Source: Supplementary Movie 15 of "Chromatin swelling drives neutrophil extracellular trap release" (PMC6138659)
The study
The authors isolate neutrophils from the blood of healthy human donors, stimulate them to form NETs (DNA released by the cell, a process called NETosis), and follow single cells by live fluorescence and atomic force microscopy to study the physical side of the process.

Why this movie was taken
It is one of three single-cell examples cropped from a larger live confocal movie, chosen to look closely at the shape of the chromatin. The cell was stimulated with 100 nM PMA. In the source movie chromatin is stained with Hoechst 33342 and membrane with PKH26; this crop is one greyscale panel, which we take to be the Hoechst (chromatin) channel, although its caption does not say so. Two-dimensional confocal movies were recorded at one picture per 2 min. The printed clock runs from 00:34:00 h to 03:10:00 h; it probably counts from PMA addition, but this is not stated for the file. Scale bar 2 µm.

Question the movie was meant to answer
Does the shape and extent of the chromatin in a single stimulated neutrophil change over time, and if so, how?

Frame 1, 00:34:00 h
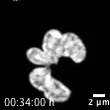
A human neutrophil keeps its DNA in a segmented nucleus, whose lobes are joined by narrow bridges and bounded by an envelope low in lamin A/C; this flexibility is thought to help the cell squeeze through tissue. Much of the chromatin is packed as heterochromatin, typically against the envelope, and the surrounding cytoplasm carries granules loaded with elastase and myeloperoxidase. PMA activates protein kinase C, and in other work this drives NADPH oxidase, release of granule enzymes toward the nucleus and histone modification, which together loosen chromatin before envelope and plasma membrane give way. The movie asks how chromatin shape and extent change along that route in one cell.

At 34 min, the chromatin is still confined and the nucleus still segmented: four or five smooth, sharply bounded lobes curve around a DNA-free bay, presumably cytoplasm, and a thin, dim bridge links the lower lobes to the upper group. Dense chromatin lines parts of the lobe edges and forms clumps inside, with paler domains between them, so the heterochromatin pattern persists. No DNA signal lies outside the lobes, which suggests that the envelope still holds, though it is not labelled here. PMA signalling has probably begun, but it has not visibly dismantled this architecture.

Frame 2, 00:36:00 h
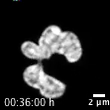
The neutrophil is moving its nucleus as a set of hinged lobes, with no sign yet that the chromatin is loosening. The upper lobes swing away from the lower pair, and the bridge between them, previously almost hidden in a narrow cleft, now spans a gap wider by roughly half a micrometre. It stays thin and dim but unbroken, so the DNA strand or its envelope sleeve gives way elastically rather than snapping. The whole nucleus also shifts by a little under a micrometre.

The PKH26-stained body of the same cell, visible in the study's full-field movie, stays put within about 0.1 µm over these two minutes, and neighbouring nuclei move in other directions. The nucleus is therefore being moved inside the cell rather than drifting with it, probably by the actomyosin and microtubule cytoskeleton; a slight tilt through the confocal plane could add to the change in shape. The same dense clumps, including the large one at the edge of the uppermost lobe, can be followed within their lobes, so the heterochromatin moves along with its lobe and keeps its arrangement. The lobe borders remain sharp and the bay free of DNA, consistent with an intact envelope.

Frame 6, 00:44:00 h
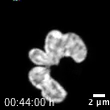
The neutrophil is still reshaping its nucleus by moving whole lobes, with the chromatin inside them not visibly loosened. The lower pair pivots about the thin bridge: its far tip swings away from the upper group, so the mouth of the DNA-free bay widens from about 4 to 5 µm, while the cleft beside the bridge closes from nearly 1 µm to a few tenths. The bridge shortens but stays continuous, so the earlier stretch was reversible and the link acts as a flexible hinge. The nucleus also travels a little over 1 µm, with the largest step in the last two minutes.

A living cytoskeleton pulling on the lobes probably drives this. The PKH26-stained cell body, seen in the study's full-field movie, shifts by only about 0.4 µm meanwhile, so drift of the cell accounts for part of the shared translation at most, and not for the pivot. The dense edge layer, the large clump in the uppermost lobe and the paler domains all persist, and the lobes have not swollen. Heterochromatin packing and confinement therefore seem to hold at 44 min, although PKMA's chemical changes could be under way unseen.

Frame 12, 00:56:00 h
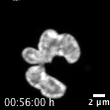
The neutrophil swings its lower lobes back toward the upper group, and the chromatin inside the lobes may be starting to look rearranged. The mouth of the DNA-free bay closes gradually from about 5 to 4 µm, undoing the earlier opening, while the upper lobes travel roughly 1 µm, farther than the pair beyond the bridge. This unequal movement again favours cytoskeletal forces over drift alone, and the bridge still holds.

Within the two large upper lobes, small pale spots give way to broader, blurrier pale zones, most clearly in the last few minutes, and the elongated lower lobe shows a paler centre inside a bright rim. Several neighbouring neutrophils in the study's full-field movie change in the same way over the same minutes. A field-wide change of focal plane, or a response that PMA has started in all of them together, would explain that better than an event private to this cell; real loosening or a shift of chromatin toward the envelope is possible but not established. The largest clumps persist, lobe sizes are nearly unchanged and the borders stay sharp, so the envelope probably still confines the DNA.

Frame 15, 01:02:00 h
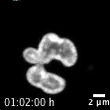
The neutrophil is folding its nucleus into a smaller, more compact shape, while chromatin appears concentrated along the lobe edges. The bay's mouth narrows from about 4 to 2.6 µm, the notch between the upper lobes softens, the bridge region looks broader as the lobes close together, and the in-plane chromatin area falls from about 57 to 53 µm². The PKH26 outline of the same cell, in the study's full-field movie, has just begun to draw in, so cell retraction and cytoskeletal pulling probably contribute; lobes rounding up out of the plane would also look smaller.

In the two large upper lobes the pale zones join into one broad, DNA-poor interior, and a bright rim becomes nearly continuous along the outer edge and the bay. The elongated lower lobe shows the same pattern; the small side lobe changes little. This shell does not swell the lobes, but it cannot be read as a private step toward swelling: the shell also strengthens in most neighbours at this moment, most strongly in one whose nucleus is still quiet. A shared focal shift or a common PMA response are both open. Borders stay sharp, so the DNA remains confined.

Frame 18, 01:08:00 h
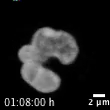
The neutrophil first draws its nucleus in to its smallest size, and then its chromatin begins to decondense and swell. By 1:06 the in-plane chromatin area has shrunk to about 50 µm², with the lobes pressed together and the clefts at the side lobe and bridge filling in, while the PKH26 outline of the whole cell contracts in the study's full-field movie. Rounding of lobes and cell probably explains this contraction, since rounder lobes show a smaller cross-section. The bright rim already weakens at 1:04 and is gone by 1:06; neighbours lose theirs then too, so part of that blur may be focal.

In the next two minutes the area jumps to about 67 µm² and the DNA signal falls by roughly a quarter, as expected if the same DNA fills more volume. Probably histone modification or cleavage weakens chromatin packing, and the freed, negatively charged polymer expands by entropy and mutual repulsion. Only a faded remnant of the largest clump persists. The outline stays fairly sharp and the bay mostly DNA-free. In the study's fixed cells lamin B1 breaks near the start of such swelling, so the envelope here may already be failing, although no label shows it.

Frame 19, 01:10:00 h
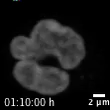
The neutrophil's chromatin is expanding quickly, and all the lobes now swell together. In two minutes the in-plane chromatin area rises from about 67 to 105 µm²: the two large upper lobes widen from about 7.6 to 9 µm, the side lobe grows from roughly 3 to 4 µm and the lower pair lengthens by about 2 µm, while the DNA signal falls to roughly half. An isotropic swelling of this size would dilute the same DNA by a similar factor, so loosened chromatin probably drives it, drawing in water and pressing outward on whatever surrounds it. Meanwhile the PKH26 outline of the cell, in the study's full-field movie, goes on contracting, so the margin between chromatin and plasma membrane shrinks from both sides.

Packing is lost unevenly. A remnant of the largest clump and a band between the lower lobes survive, and pale hollows reappear in the lower lobes, so their evenness at 1:08 was partly temporary or focal. The swollen lobes almost close the mouth of the bay, from about 2 µm to a few tenths. The lobed outline and DNA-poor bay persist, so the lobes have not yet mixed; whether the envelope still holds, or has opened but not yet let the chromatin merge, cannot be told from DNA alone.

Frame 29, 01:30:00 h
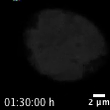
The neutrophil's chromatin swells out of its lobed form and merges into one nearly uniform mass that fills most of the cell, probably spilling into the cytoplasm. The fast phase ends by 1:14: the mass widens from about 12.5 to 15.5 µm, its in-plane area rises from about 105 to 146 µm², its signal drops sharply, and the bay shrinks to a slit. By 1:20 DNA has filled most of that slit, and the borders between lobes fade. Such mixing would need the envelope to have opened, although in the study's full-field movie PKH26-stained strands still mark some of the old clefts, so scraps of membrane survive between former lobes.

From 1:14 the outline shrinks steadily, to about 116 µm² and 13.5 µm wide at 1:30. The PKH26 rim of the same cell closely surrounds the chromatin and contracts over the same minutes, so the cell is rounding up and limits the chromatin in this plane; some probably spreads above and below it. A neighbour's still-unswollen nucleus dims by a similar fraction after 1:14, so bleaching explains much of the later loss of signal. The peripheral notches coincide with thick PKH26 patches and the small voids with PKH26 spots, so membrane-rich cytoplasm and vesicles probably exclude chromatin there.

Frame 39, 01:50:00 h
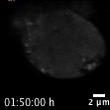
The neutrophil's outer boundary ruptures at one pole, releasing part of its decondensed chromatin as a NET. Between 1:30 and 1:32 a diffuse DNA cloud appears beyond the notched side, reaching about 3 to 4 µm out, and the signal inside the cell falls to about half. In the study's full-field movie the PKH26 rim weakens by about half at that same spot in the same interval, while elsewhere it stays continuous, which supports a local breach. Swollen chromatin pressing on a weakened membrane and cortex would explain such sudden escape; the pressure itself is not measured here.

Release is then partial and slow. The cloud thins by 1:50, presumably as DNA spreads or leaves the plane, while most of the body stays about 14 µm wide, with a smooth edge opposite the breach. From 1:34 to 1:42 the interior brightens again, to slightly above its level before the breach. Two neighbours brighten after sudden dips of their own a few minutes later, so a focal shift is unlikely; Hoechst probably enters freely once the membrane leaks and finds the opened DNA. Chromatin also spreads into most of the peripheral notches, and bright specks appear and strengthen within the PKH26-rich rim and the remaining gap, probably DNA caught on membrane or granule remnants.

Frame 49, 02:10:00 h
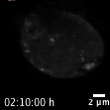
The neutrophil keeps losing diffuse chromatin slowly, while a small amount of DNA stays in, or gathers into, local foci. The body remains about 14 µm wide, so swelling has not resumed, but its DNA signal falls gradually. The loss is greatest beside the breached pole, where a stretch of margin becomes almost indistinct by 2:10, and the cloud outside nearly vanishes. Bleaching alone should dim the cell more evenly, so loosened DNA is probably still spreading outward or out of the plane.

Near a former small void, a faint curved strand appears at 1:56, looks branched by 2:00, then shortens into a compact spot by 2:04 that persists. A short row of specks also emerges beside the remaining gap. These may be DNA strands recoiling as tension drops, or DNA caught on membrane or granule remnants; drift into focus is possible. The smooth far edge persists, so the cell remnant still partly holds its chromatin.

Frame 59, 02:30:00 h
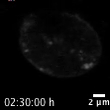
The neutrophil's remnant is emptying of its loosened chromatin, leaving a thin DNA-bearing shell and a few anchored foci. The interior haze changes little until about 2:16, then thins first near the breached pole and across the centre by 2:24. It lasts longer along the smooth far flank, but by 2:30 little is left there either. The compact foci and the large patch at the margin fade much less, so bleaching alone does not explain the loss; DNA is probably still spreading out through the breach or out of the plane, perhaps helped by nuclease or protease trimming.

The rim now stands out and coincides with the PKH26-stained margin in the study's full-field movie, so DNA is probably stuck to membrane or cortical remnants. The remnant keeps its width: both flanks shift by about 0.25 µm in the same direction, as do the neighbouring cells, so this is drift of the whole field and not deflation. The compact spot moves about 0.6 µm, more than this drift, and lies beside an internal strip of PKH26, suggesting DNA held on a membrane fragment. A faint neighbour of the speck row becomes distinct, mostly after 2:20; local DNA gathering, exposure as the haze clears, or slow drift into focus could each explain it.

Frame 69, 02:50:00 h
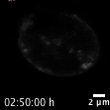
The neutrophil's remnant has settled into a slow, largely passive decline: what little loosened chromatin remains keeps thinning, while anchored DNA holds its place. The interior haze fades gradually, and the body stays close to 13.5 µm wide. The rim and most foci shift together by about 0.2 µm, keeping nearly the same spacing, but the neighbouring cells shift the same way, so this is drift of the field. The constant spacing still shows that the foci are held rather than diffusing freely, and most of those at the margin lie within the PKH26-stained rim.

Attached DNA is now dimming too. The large marginal patch and several foci weaken, and one rim focus loses much of its contrast with its neighbours; bleaching, dye loss or slow nuclease digestion could each contribute. Near the centre, a diffuse patch resolves by 2:46 into a faint ring about 1 µm across, and the compact spot's neighbour becomes clearer. A strip of PKH26 signal joins the compact spot to the ring, so DNA probably coats a vesicle or membrane fragment there, though slow drift into focus is as likely as new assembly. No renewed swelling or second outflow appears.

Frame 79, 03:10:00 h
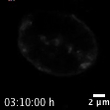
The neutrophil's remnant is almost unchanged in form, with no renewed swelling or second burst of DNA release. It drifts slightly together with its neighbours, and beyond that drift its outline shrinks by only about 1%, roughly 0.1 to 0.2 µm across its width, with the far flank moving more than the opposite side. A slight slackening of the scaffold would fit, since with most chromatin gone little swelling pressure should remain to hold the membrane or cortex taut; settling or a focal shift could produce as small a change.

The large marginal patch keeps dimming and the compact spot is fainter than before, through bleaching, dye loss or gradual DNA digestion. The central ring blurs into an irregular patch but still lies on the internal PKH26 strip in the study's full-field movie, so DNA held on a membrane fragment remains the likeliest reading. One focus in the speck row fluctuates, then stretches into a streak about 1 µm long. It carries no clear PKH26 signal, so it may be a flexible DNA strand reorienting away from membrane. The persistent rim and foci show that some DNA remains attached to the remnant even after extensive chromatin release.

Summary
A neutrophil packs its DNA into flexible lobes; in other work, PMA signalling leads to chromatin loosening, after which envelope and plasma membrane fail. From 0:34 to about 0:56 this cell moved its lobes about a thin bridge, probably by cytoskeletal force, while dense clumps kept their places. Between 0:56 and 1:06 the nucleus drew in from about 57 to 50 µm² in the plane as the cell began to retract; a bright chromatin rim came and went, but neighbours showed it at the same time. From 1:08 the chromatin swelled abruptly, reaching about 146 µm² and 15.5 µm by 1:14 and dimming, as expected if the same DNA fills more volume. Lobes merged by 1:20–1:30 as DNA filled the bay, probably through an opened envelope, while the rounding cell, outlined by PKH26 in the study's full-field movie, pressed the mass back to about 116 µm². By 1:32 a DNA cloud appeared outside one pole, where the PKH26 rim weakened: local rupture and NET release. The interior dimmed, brightened again by about 1:42, probably as Hoechst entered, and then emptied, mostly by 2:30, leaving a rim and foci that faded with little further change in size until 3:10.

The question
Yes. Chromatin changes from compact lobes, about 10 by 12 µm together at 0:34, through a slight contraction, to a swollen lobed mass about 12.5 µm across at 1:10, then to one bounded, nearly uniform body 15.5 µm wide at 1:14 and 13.5 µm at 1:30. From 1:32 some DNA lies outside, and by 3:10 mainly a rim and foci remain. The movie answers clearly for shape and in-plane extent: 0:34, 1:06 and 1:14 show the start and peak of the change, 2:10 and 3:10 its aftermath. It answers only partly for mechanism and released amount. It is one cell in one plane; the panel matches the Hoechst channel of the full-field movie, but it shows no membrane or envelope itself. Nuclei that have not swollen also dim, so bleaching limits what brightness can say.

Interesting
1. The nucleus drew in before it swelled, and several neighbours did the same before their own swelling, at different times. This could mean that lobes and cell round up before chromatin pressure takes over. Confidence is moderate, because lobes moving out of the plane would also look smaller. The peripheral shell seen at the same time is weaker evidence: it appeared together in most cells, including one that swelled only about 50 min later, so a focal shift may have made it. Fast three-dimensional imaging with lamin B receptor and histone labels would separate these.

2. Swelling began abruptly and involved all lobes within minutes. A threshold may exist at which packing or envelope resistance fails; in the study's fixed cells lamin B1 breaks near this stage. I am fairly sure of the timing, but not of the cause. Live lamin and calcium reporters could show what comes first; changing osmolarity or salt would test whether polymer swelling drives it.

3. Some DNA stayed on the rim and in foci after most chromatin had gone. Most of it coincides with PKH26-stained membrane at the margin and on an internal strip, so membrane remnants probably anchor it, though one late streak carries no PKH26. Retention is fairly certain; the molecular anchor is a guess. Actin and myeloperoxidase labels, followed by DNase or high-salt washes, could identify it.

